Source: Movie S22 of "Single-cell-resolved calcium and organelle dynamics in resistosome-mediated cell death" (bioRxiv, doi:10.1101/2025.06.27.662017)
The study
The authors switch on a plant immune receptor, the helper NLR NRC4, in living Nicotiana benthamiana leaves and film subcellular structures in single cells. Leaves transiently express the sensor Rpi-blb2, NRC4-GFP and the copper-responsive activator CUP2-p65. Copper solution, applied two days after agroinfiltration, induces the pathogen effector AVRblb2, which activates NRC4 through Rpi-blb2; this is known to lead to hypersensitive cell death.

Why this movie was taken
To follow the nuclear envelope directly. Left panel: AtPNET2-mOrange2 (magenta), an outer nuclear membrane marker. Middle: NRC4-GFP (yellow) and plastids (cyan; chlorophyll autofluorescence elsewhere in the paper). Right: merge of all three channels. Confocal 3D stacks, apparently shown as projections; 27 frames, about 1.6 min apart by the printed clock (read as h:min:s), from -16 min 14 s to 25 min 57 s. Zero is a reference event chosen by the authors in the NRC4-GFP channel, not copper addition. Scale bar 10 µm. Whether the plants are wild type or nrc mutant is not stated for this movie.

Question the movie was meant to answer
Does the distribution of the nuclear envelope marker change over the recording, and if so, when relative to the NRC4-GFP signal?

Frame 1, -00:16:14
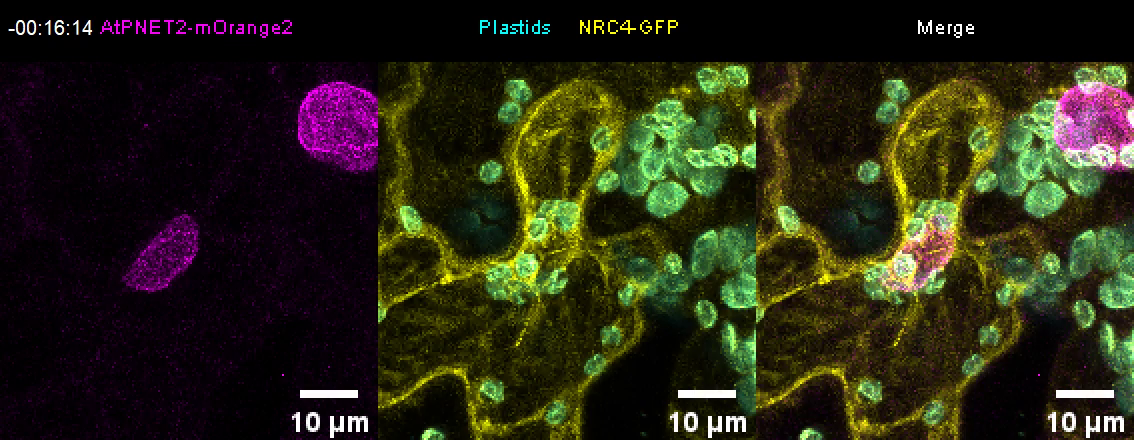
The leaf epidermis here is a sheet of lobed pavement cells, each with a large central vacuole that presses the cytoplasm into a thin layer against the wall. Strands of cytoplasm link this layer to the nucleus. AtPNET2-mOrange2 marks the nuclear envelope; the authors use it as an outer-membrane marker, although other work places PNET2 in the inner membrane, beside the lamina (PMC9980628). The two membranes join at the pores and are continuous with the ER, so light microscopy cannot say which one carries the signal. NRC4 is a helper receptor: in other work it moves to the plasma membrane on activation (PMC9975942), where resistosomes are thought to admit calcium and lead to cell death. The experiment asks whether the nuclear envelope holds together through that process.

Sixteen minutes before the reference event, the cells still look structurally intact. NRC4-GFP is spread along the cell margins and through fine strands, without conspicuous puncta, as expected for mostly cytoplasmic receptor. Because copper was added at an unstated earlier time, signalling may already have begun. The central cell's nucleus is elongated and smoothly bounded, about 16 by 9 µm, with plastids clustered around it, and PNET2 is confined to its surface. A rounder, brighter nucleus lies near large plastids in a region with little NRC4-GFP; it probably belongs to another cell, with transient expression differing between cells. Projection could superimpose plastids and nuclei at different depths.

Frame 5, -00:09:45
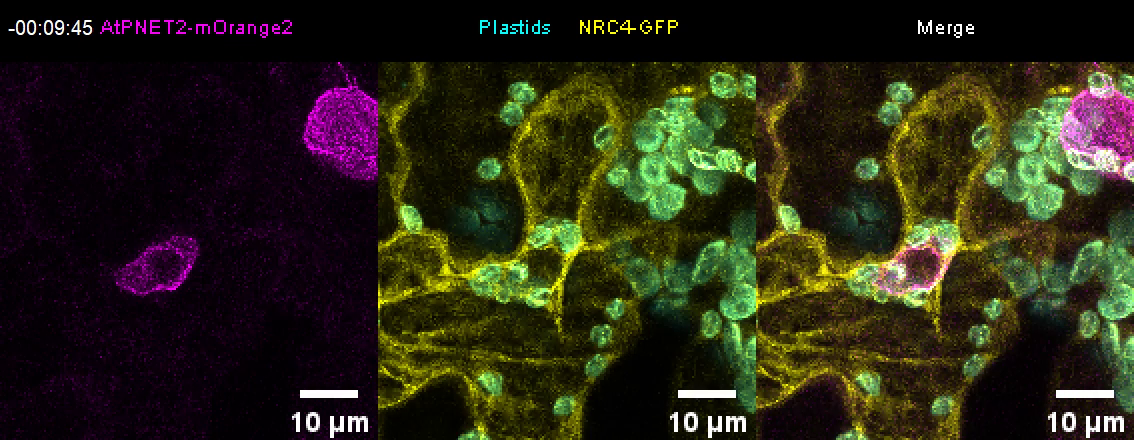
The central cell is still alive and moving its cytoplasm: strands carrying NRC4-GFP thin, vanish and re-form between frames, including a tapering one beside the nucleus and long strands across the vacuole below it. Such remodelling normally needs working actin and myosin and an intact vacuole, so any signalling under way has not yet stopped transport. NRC4-GFP stays along the cell margins and in strands; a few bright specks near the nucleus do not persist, so there is no sustained clustering.

PNET2 in this nucleus now outlines a rim around a dark interior, where NRC4-GFP is also weak. The rim appears by about -13 min and remains closed, with no PNET2 spreading into the cytoplasm. Most probably the nucleus shifted in depth, so its upper or lower face left the stack; local loss of marker cannot be excluded. The neighbouring nucleus grows a fine PNET2-positive thread, perhaps an envelope extension or connected ER, while its surface stays continuous.

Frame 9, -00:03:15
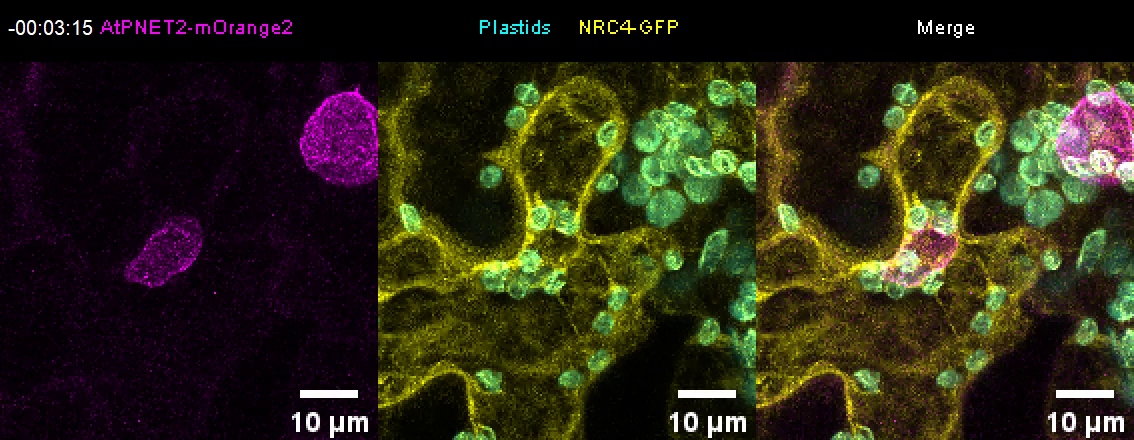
The central cell's nuclear envelope is still closed three minutes before the reference event. PNET2 again covers most of the nuclear face, after the dark interior became less distinct over several frames, and the marker has not spread into the cytoplasm. This recovery weakens the idea that the envelope had lost marker. Deep, dim chloroplasts, probably mesophyll, fade over the same minutes while NRC4-GFP fills in across the cell face and a lobe beside the nucleus. All three changes fit tissue shifting relative to the stack, so the broader NRC4-GFP need not mean that the receptor has redistributed.

The cell is still moving its cytoplasm: a long thread below the nucleus gives way to finer, angled strands, and small plastids near the nucleus rearrange. NRC4-GFP remains in cytoplasm and strands, with scattered specks but no lasting clusters. On the neighbouring nucleus, the PNET2 thread shortens to a nub, so it was probably a transient extension and not envelope breakdown, although it may partly have left the stack.

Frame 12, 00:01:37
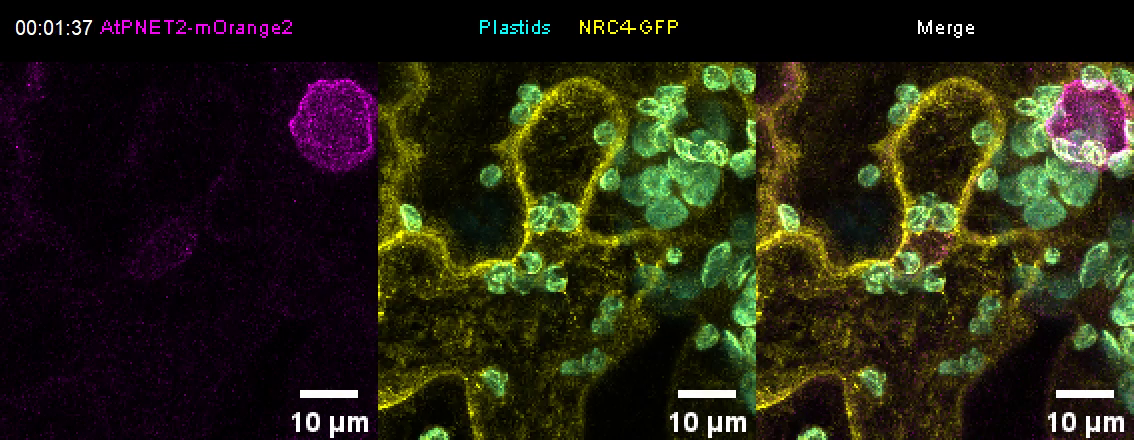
The central cell crosses into a new state around the reference event: its cytoplasm stops moving, its nuclear envelope loses most of its PNET2 signal and NRC4-GFP becomes granular. The first signs come at -01:38. NRC4-GFP sharpens along the lobe margin and a small lobe beside the nucleus, perhaps as receptor gathers at the membrane, and weak PNET2 appears along one side of the adjoining lobe's neck while the nucleus is still almost as bright as before. Some marker may therefore enter connected ER before the nuclear loss, unless this faint signal lies in the cell across the wall. By zero the nuclear signal has fallen sharply, and by 01:37 it is down by about two-thirds, leaving a faint outline. The neck signal also fades, so visible relocation does not account for the loss; dilution, degradation or acid quenching of mOrange2 could. The neighbouring nucleus dims by only about a fifth and the plastids beside the central one hold position, so bleaching or a depth shift explains a small part at most.

From zero, NRC4-GFP breaks into fine specks across the cell face, probably resistosome clusters at the plasma membrane, while the margins remain labelled. The last fine strands below the nucleus disappear, and the NRC4-GFP pattern now changes far less from frame to frame, so transport has probably failed. The nuclear outline persists, so marker loss does not by itself show that the envelope has ruptured.

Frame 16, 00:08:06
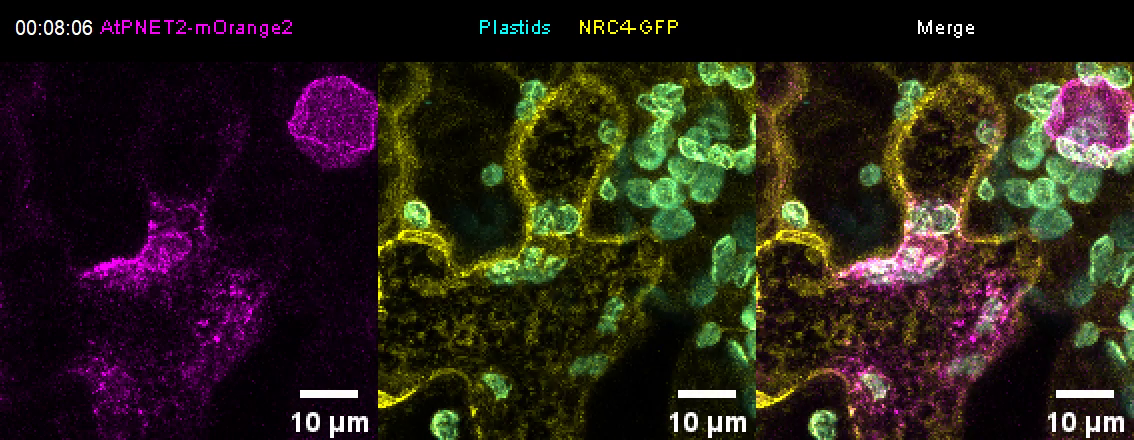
The central cell's envelope marker reappears but is no longer confined to the nucleus. PNET2 stays faint until about 03:14, when the nuclear outline already looks shorter, about 12 µm long instead of 16. The signal rises at 04:52 and brightens strongly by 06:29. It now marks a clear small ring at the nucleus, about 8 µm across, the cytoplasm around the clumped plastids beside it, rims around the plastids at the lobe neck, and speckled patches near plastids farther away. Some marker has probably moved into ER, which then collapsed into these cytoplasmic pockets. The ring suggests that at least part of the envelope persists around a shrinking nucleus, so complete breakdown is not shown.

By 08:06 the cell's total PNET2-channel signal is about three times its starting level, so nuclear marker that merely spread and regathered cannot easily supply it. Recovery from acid quenching, diffuse ER marker that was too dim to see until it compacted, cytoplasm moving into the stack, or autofluorescence must add to it; the movie does not separate these. The neighbouring nucleus keeps PNET2 at its surface and its brightness barely changes, so the rise is specific to this cell.

NRC4-GFP becomes mottled, with dark gaps between patches, while the margins remain labelled. At one bulge beyond the plastid clump it splits from 03:14 into two contours enclosing a lens, probably a pocket of cytoplasm between plasma membrane and tonoplast. No strands re-form, consistent with advancing cytoplasmic collapse.

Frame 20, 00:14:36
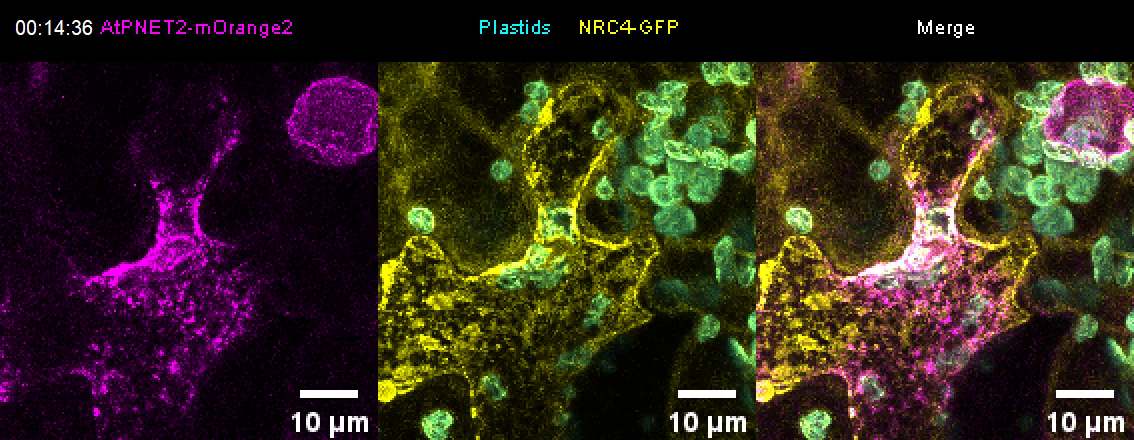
The central cell is now losing its shape as its protoplast apparently shrinks from the wall. NRC4-GFP at the lobe margin first brightens and sharpens by 11:21, then between 12:58 and 14:36 draws inward abruptly into an uneven, clumped edge, with a fainter outline left outside it. The neck also narrows, and its two rounded plastids have lost their distinct outlines. This fits loss of turgor, probably after membrane or vacuole failure, though neither rupture is seen directly.

PNET2 brightens further and spreads from the pockets around the nucleus along the neck and one side of the lobe, and as coarse specks across the cell face. These specks probably mark fragmented ER, but the compacting cytoplasm could also concentrate signal or autofluorescence. A small oval rim, less distinct at 11:21–12:58, can be picked out again beside a rounded plastid at 14:36. Signal within and around it is now nearly as bright, so surviving envelope is plausible but no longer clearly shown. NRC4-GFP gathers into larger patches that only partly match PNET2, arguing against simple bleed-through. The neighbouring nucleus dims slightly but stays bounded.

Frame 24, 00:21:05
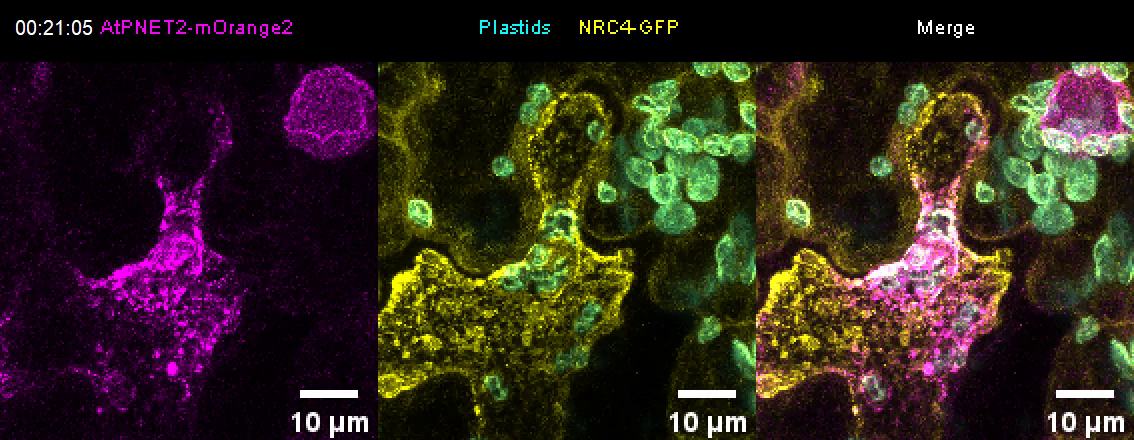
The central cell's protoplast keeps shrinking from its wall, so turgor is not recovering. Its right-hand corner pulls in most between 14:36 and 16:13; retraction then slows, but a dark gap bordered by faint NRC4-GFP, probably from neighbouring cells, becomes clear along the margins and around the lobe tip by 21:05. NRC4-GFP at the lobe margin loses its continuous edge and becomes granular, probably as the membrane and adhering cytoplasm crumple. The plastids stay nearly fixed relative to the cell body, consistent with transport having stopped.

PNET2 shows no second loss or rapid spread. It stays concentrated around the nucleus and neck, with persistent specks over the cell face and one round body that brightens, perhaps a swollen or aggregated ER fragment. The small nuclear rim becomes harder to separate from surrounding signal, so envelope integrity cannot be judged here. The neighbouring nucleus stays bounded but dims, and its edge becomes scalloped against adjoining plastids, perhaps by pressing or tissue movement.

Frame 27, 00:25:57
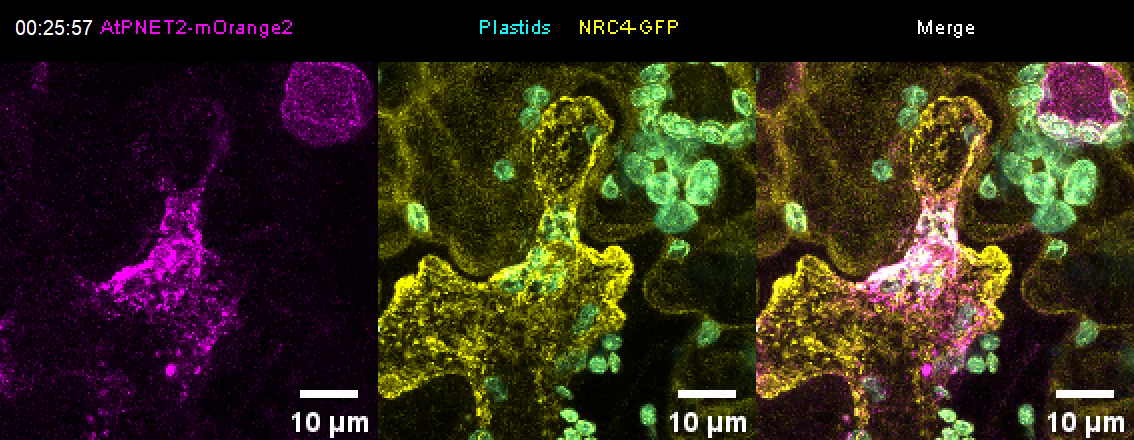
The central cell has reached a collapsed, largely static state, with no sign of recovery. Its right-hand corner shrinks no further but becomes rounded and scalloped, and NRC4-GFP brightens there from 24:20, possibly because slack plasma membrane and cytoplasm are folding or blebbing. Some of this is probably a depth change: small plastids appear beside the cell and deeper chloroplasts fade over the same frames.

PNET2 stays packed around the nucleus and neck. Its specks over the cell face thin out, which may share that depth change, while the round body persists. No clear nuclear rim can be separated from the surrounding signal, so final envelope rupture remains unproven. The neighbouring nucleus dims further but stays bounded, and its scalloping softens, favouring tissue movement over injury.

Overall, this cell's PNET2 pattern changes abruptly around the onset of NRC4-GFP granularity, returns dispersed by about 6 min, and never regains its original confinement to the nuclear surface.

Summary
In leaf pavement cells, NRC4 waits in the cytoplasm. In other work it moves to the plasma membrane on activation (PMC9975942), where resistosomes are thought to admit calcium and lead to cell death. From -16:14 to -03:15 the central cell still remodels its cytoplasmic strands, spreads NRC4-GFP along margins and strands, and confines PNET2 to a closed nuclear surface. At -01:38 NRC4-GFP sharpens along the margins and weak PNET2 appears beside the lobe neck. By 01:37 NRC4-GFP is granular, strands are gone, movement has largely stopped and nuclear PNET2 is down by about two-thirds. From 04:52 to 08:06 PNET2 returns around a smaller nuclear rim and also in cytoplasmic pockets and specks, probably ER, and the cell's total signal climbs to about three times its starting level. By 14:36 the protoplast is pulling away from its wall, suggesting lost turgor, and PNET2 has spread along the neck and lobe. By 25:57 the collapsed cell is largely static and no nuclear rim can be distinguished. The neighbouring nucleus, in a region with little NRC4-GFP, dims but stays bounded. Vacuole and plasma membrane rupture were not directly seen.

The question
Yes, the PNET2 distribution changes, and the movie answers the timing fairly clearly for one cell. PNET2 is nuclear at -16:14 and -03:15. Faint extranuclear signal appears at -01:38, one frame before NRC4-GFP becomes granular, though it could lie in the adjoining cell. The nuclear signal falls sharply by zero, together with granularity; with frames 1.6 minutes apart, the order of those two cannot be resolved. Obvious dispersal comes at 04:52–08:06, after NRC4-GFP has changed, spreads further by 14:36 and remains at 25:57. The mechanism is answered only partly: a clear small rim at 04:52–08:06 shows that dispersal does not prove envelope rupture, and later the rim is too obscured to judge. In another recording from this study, nuclear-targeted BFP enters the cytoplasm about 1.5 minutes before its zero, so nuclear contents can leak at this stage. There is no inactive-receptor control here, and causation cannot be assigned.

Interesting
1. PNET2 dims for about 5 minutes, then returns to a total about five times its starting level by 16:13. Spreading and regathering of visible nuclear marker cannot easily explain that gain. Recovery from acid quenching (mOrange2 is pH-sensitive, PMC4474633), compaction of ER marker previously too dim to see, cytoplasm entering the stack or autofluorescence could. A LifeAct-mOrange2 recording from this study only dims over 19 minutes, which argues weakly against autofluorescence. The dip and rise are clear, their cause uncertain. Test with a cytosolic pH sensor, an acid-resistant PNET2 fusion and cells lacking any orange marker.

2. PNET2 may escape into ER while part of the envelope survives. Other work describes PNET2 as an inner-membrane protein (PMC9980628), so escape could mean release from lamina-like tethers. Confidence is moderate for relocation, low for mechanism. Test by imaging PNET2 with ER, inner- and outer-membrane markers and a nucleoplasmic reporter in the same cell, then electron microscopy.

3. Retraction from the wall becomes obvious 13–15 minutes after NRC4-GFP granularity, suggesting that internal disorganisation precedes turgor failure. In another recording from this study, the tonoplast marker TPK1 collapses into the cell interior between about 12 and 17 minutes, so vacuole failure may be the step that releases turgor. The order is fairly clear in this cell, its generality unknown. Test with tonoplast marker, membrane-impermeant dye and calcium imaging together across many cells, with resistosome-dead NRC4.

